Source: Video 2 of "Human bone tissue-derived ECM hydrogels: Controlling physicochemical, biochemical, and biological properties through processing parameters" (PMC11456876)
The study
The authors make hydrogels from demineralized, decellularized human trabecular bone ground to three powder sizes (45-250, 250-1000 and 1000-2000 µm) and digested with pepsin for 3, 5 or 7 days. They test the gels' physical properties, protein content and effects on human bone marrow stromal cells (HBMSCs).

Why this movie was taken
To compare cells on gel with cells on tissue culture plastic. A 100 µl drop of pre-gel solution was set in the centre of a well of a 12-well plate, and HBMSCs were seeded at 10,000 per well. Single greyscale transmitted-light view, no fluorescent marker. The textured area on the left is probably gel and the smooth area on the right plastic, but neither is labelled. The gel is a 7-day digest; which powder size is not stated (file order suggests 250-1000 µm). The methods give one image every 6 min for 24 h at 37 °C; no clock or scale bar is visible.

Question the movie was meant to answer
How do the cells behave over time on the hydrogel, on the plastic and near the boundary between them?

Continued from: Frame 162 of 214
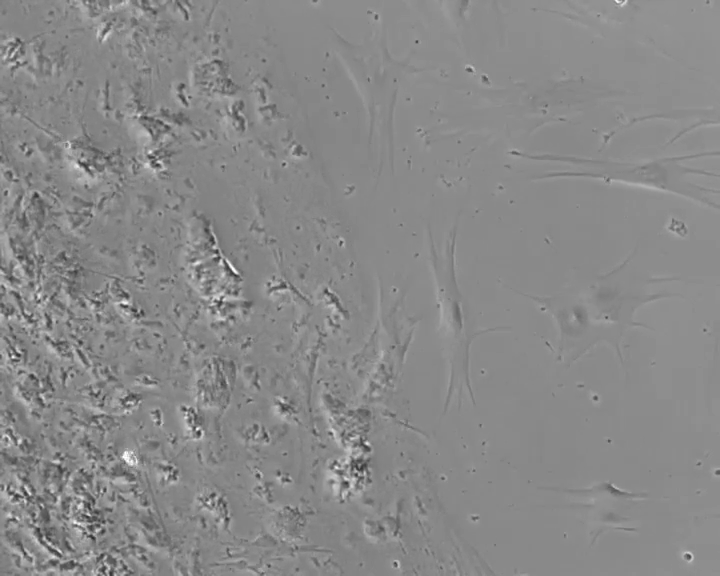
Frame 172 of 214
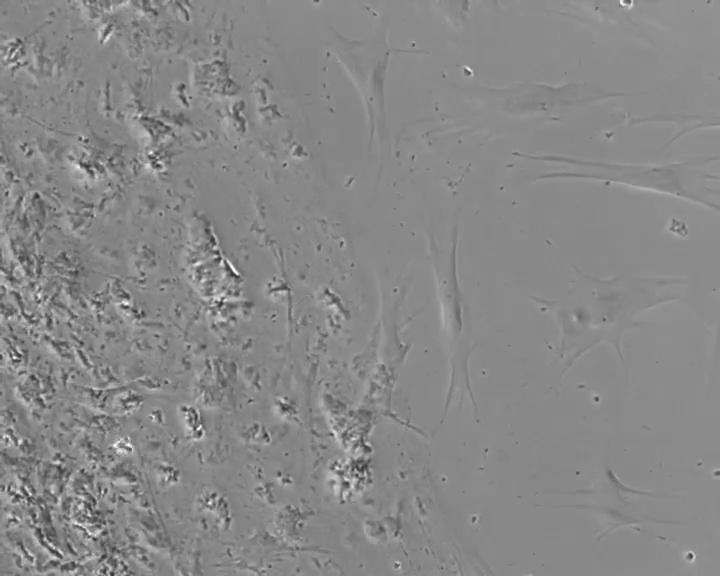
The stromal cells are concentrating tension into fewer edges and processes while largely holding their positions. On plastic, the ruffled sheet reaching toward the gel gradually resolves into a long, granular body lying roughly across the boundary direction, so it is a polarising cell that has not yet reached the margin. The Y-shaped cell regains a thicker, tapered body and a thin side process, showing that its earlier fading was not detachment. The cell near the fixed round mark replaces several prongs with broad concave edges, and the isolated cell draws its peaked edge into an arc. The spindle beside the middle of the margin loses a side process but keeps its axis.

On the gel, a slanting process beside a clump swings steeper and lengthens, probably as a cell shifts anchors. Deeper in, a thin strand beside another clump becomes distinct, either an extending process or matrix under traction. The bright body keeps blebbing, and no cell clearly crosses.

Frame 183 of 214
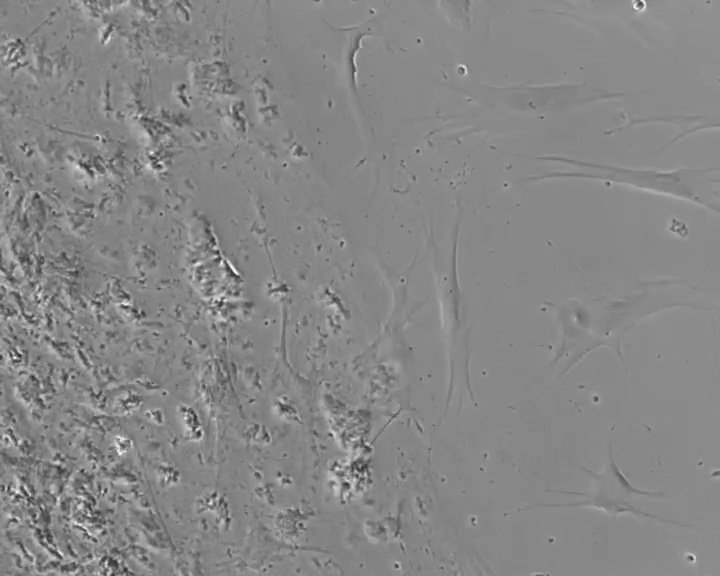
The stromal cells are rebuilding their anchors on both surfaces within about an hour at the stated interval. At the margin, the straddling cell is shifting its weight onto plastic: it narrows to a slender, branched form whose prongs reach over plastic, and its thicker central body swells just outside the gel edge. Below it, the dark process that ran from the gel onto plastic breaks its line. Its plastic end stays behind as a short fragment, while a new straight segment pulls taut from a lower clump. Myosin tension has probably begun to pull loose the cell's gel-side attachments.

On the gel, the steepened process beside a clump thickens, then its lower end bends toward neighbouring matrix behind a small ruffled edge and smooths into a continuous curve. Actin is probably driving this protrusion, with tension following as the new contact holds; the ruffle argues against a passively pulled fibre. Deeper in, a low granular patch gains streaks and a fine line toward the next clump, either an extending cell or matrix under traction.

On plastic, the Y-shaped cell contracts from a broad triangle into a thick, curved rod with a fading tail, while the isolated cell gathers into an angular body with several sharp prongs. The cell near the fixed round mark stretches away from the gel. The bright body still blebs.

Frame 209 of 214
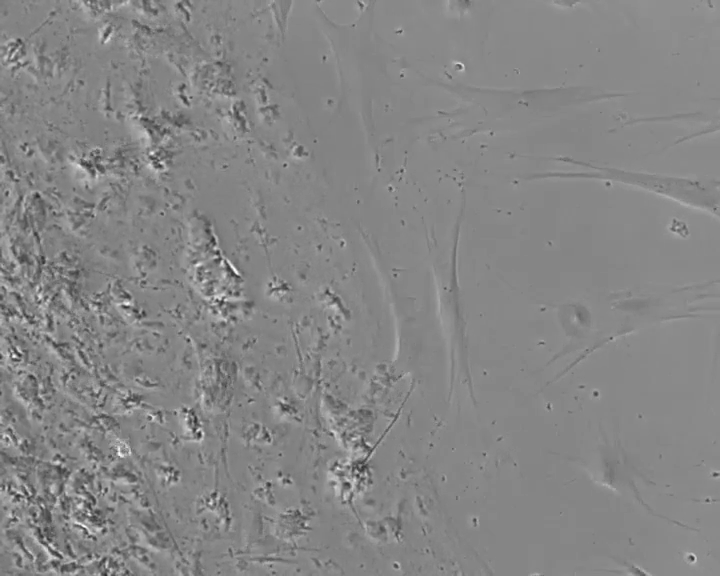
The straddling stromal cell lets go of the gel and draws its body onto plastic, a clear boundary crossing. Within about 12 minutes at the stated interval, its rear sheet peels off the matrix patch at the edge and rolls into a thick, curved cord, still tied to the dark process rooted in a gel clump. The cord behaves as a retraction fibre: it bows out, thins and swells into a small branched knot, and by about an hour its link to the cell has gone. In other migrating cells such fibres are drawn from the trailing end and eventually break (PMC5674152). The freed cell drops its prongs and becomes a smooth spindle just outside the margin, nearly parallel to it, with only its tail at the matrix patch. Myosin contraction probably drove the release. The process left behind kinks, then straightens and lengthens, so it is probably still held by a living cell under tension.

On the gel, the curved process lets go of its upper clump, shortens and shifts toward its newer lower contact, as expected if that contact held while the rear released. The granular patch grows a curved upper process.

On plastic, the Y-shaped cell's rod respreads into a broad, faint sheet. The isolated cell releases its gel-facing processes and its nucleus-like region turns by about a right angle. The cell near the fixed round mark elongates away from the gel, its nuclear oval sharpening among parallel streaks. The spindle keeps its axis and the bright body still blebs.

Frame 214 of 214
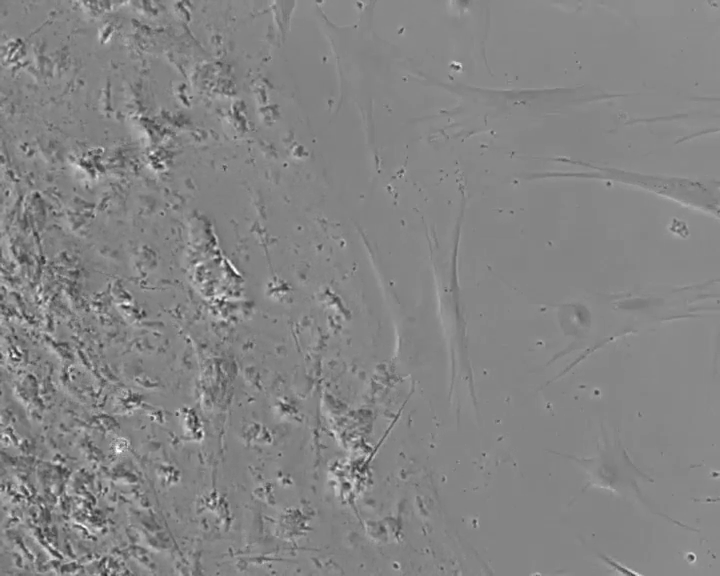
The stromal cells end the movie attached and still remodelling, with little net travel in these last 30 minutes or so at the stated interval. On plastic, the isolated cell keeps its body in place while its nucleus-like oval rounds up again and the edges on the side away from the gel sharpen, probably as actomyosin tension is redistributed between persistent adhesions. A thick spindle pushes farther into view below it, a cell arriving from outside the field. The long spindles keep their axes, so stable and fluctuating polarity coexist on the same surface. The cell that left the gel stays on plastic as a spindle along the margin, its tail still at the matrix patch.

On the gel, two fine strands below the granular patch draw together into a single thin line, consistent with processes merging or one retracting, though matrix shifting under traction could look similar. The bright body still changes lobes without spreading.

Over the whole movie, cells spread and elongate on both surfaces, and one cell that straddled the margin ended on the plastic side. The gel therefore permits attachment, traction and release, but its texture hides too many cell edges for a fair comparison of spreading or migration speed.

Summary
The stromal cells attached, flattened, then pulled their thin sheets into shapes anchored at a few points, probably by actin protrusion followed by myosin tension on integrin adhesions. Times assume one frame per 6 min, about 21 h in total. By 0.5–1 h (frames 6–10), early cells on plastic had become thin discs, and nearly all had flattened by about 1.3 h. Clear cells on the gel flattened over the same period, the first by 0.5 h (frames 3–6); one of a touching pair lagged until about 2.4–2.7 h (frames 25–28). Fine streaks appeared by 3.7 h, long spindles by 8.7 h, and concave, multi-pronged cells by 10.5 h on plastic. On the gel, spindles and processes became clear from about 10 h. Near 18–20 h, one cell left the gel margin for plastic. No division was visible.

A round mark on the plastic, beside one nucleus-like oval, moves with the substrate from frame 1 to frame 214. It is probably a blemish in the plate and is not a second nucleus.

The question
The movie answers it partly. Cells spread and elongate on plastic (frames 6–14, 88–214) and on gel (frames 3–14, 106–147), with modest net travel. One gel cell moved onto a neighbouring clump by about its own width (frames 98–147), and the isolated cell on plastic ended about one spread-disc diameter from its start, nearer the gel. Processes on the gel extend, release and swing, probably testing matrix anchors.

At the boundary, processes first reach over plastic (frames 34–70), then one cell straddles the edge with a concave front on plastic (from about frame 80). At frames 178–201 it peels its rear off the gel, trails a retraction fibre that thins, beads and parts, and becomes a spindle just outside the margin. This gel-to-plastic crossing is clear but short. The cell is probably the tapered one seen just inside the margin in frame 1; a neighbouring gel cell is the alternative. Gel texture prevents a fair comparison of spreading or speed.

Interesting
The crossing goes from the gel to the probably stiffer plastic. Mesenchymal stem cells move up stiffness gradients on other hydrogels (PMC3016411), but adhesion differences or chance could explain one cell. Counting crossings in both directions in many wells, with gels of matched stiffness, would test this.

Spindles nearest the margin end roughly parallel to it, whereas several farther out lie across that direction (frame 214). One companion movie (mmc4) also shows spindles along the margin, but in mmc2 one cell meets the edge at an angle. The edge may guide cells by topography or stiffness; confidence is low. Measuring orientation against distance would help.

The isolated cell repeatedly gathers, spreads and re-forms prongs, while a neighbouring spindle keeps its axis. The reversals are clear; unstable adhesion or fluctuating contractility is a guess. Live actin and paxillin imaging, with mild ROCK inhibition, could separate these.

Dark specks on plastic rise about fourfold, from roughly 20 to 80 in the counted area. Some form when a retracting process draws into a beaded thread and breaks (frames 119–133), so part of them is cell membrane. Migrasomes form on such retraction fibres (PMC11473597), but nothing here identifies them; others may be debris. Tetraspanin labelling and a cell-free gel control would tell.

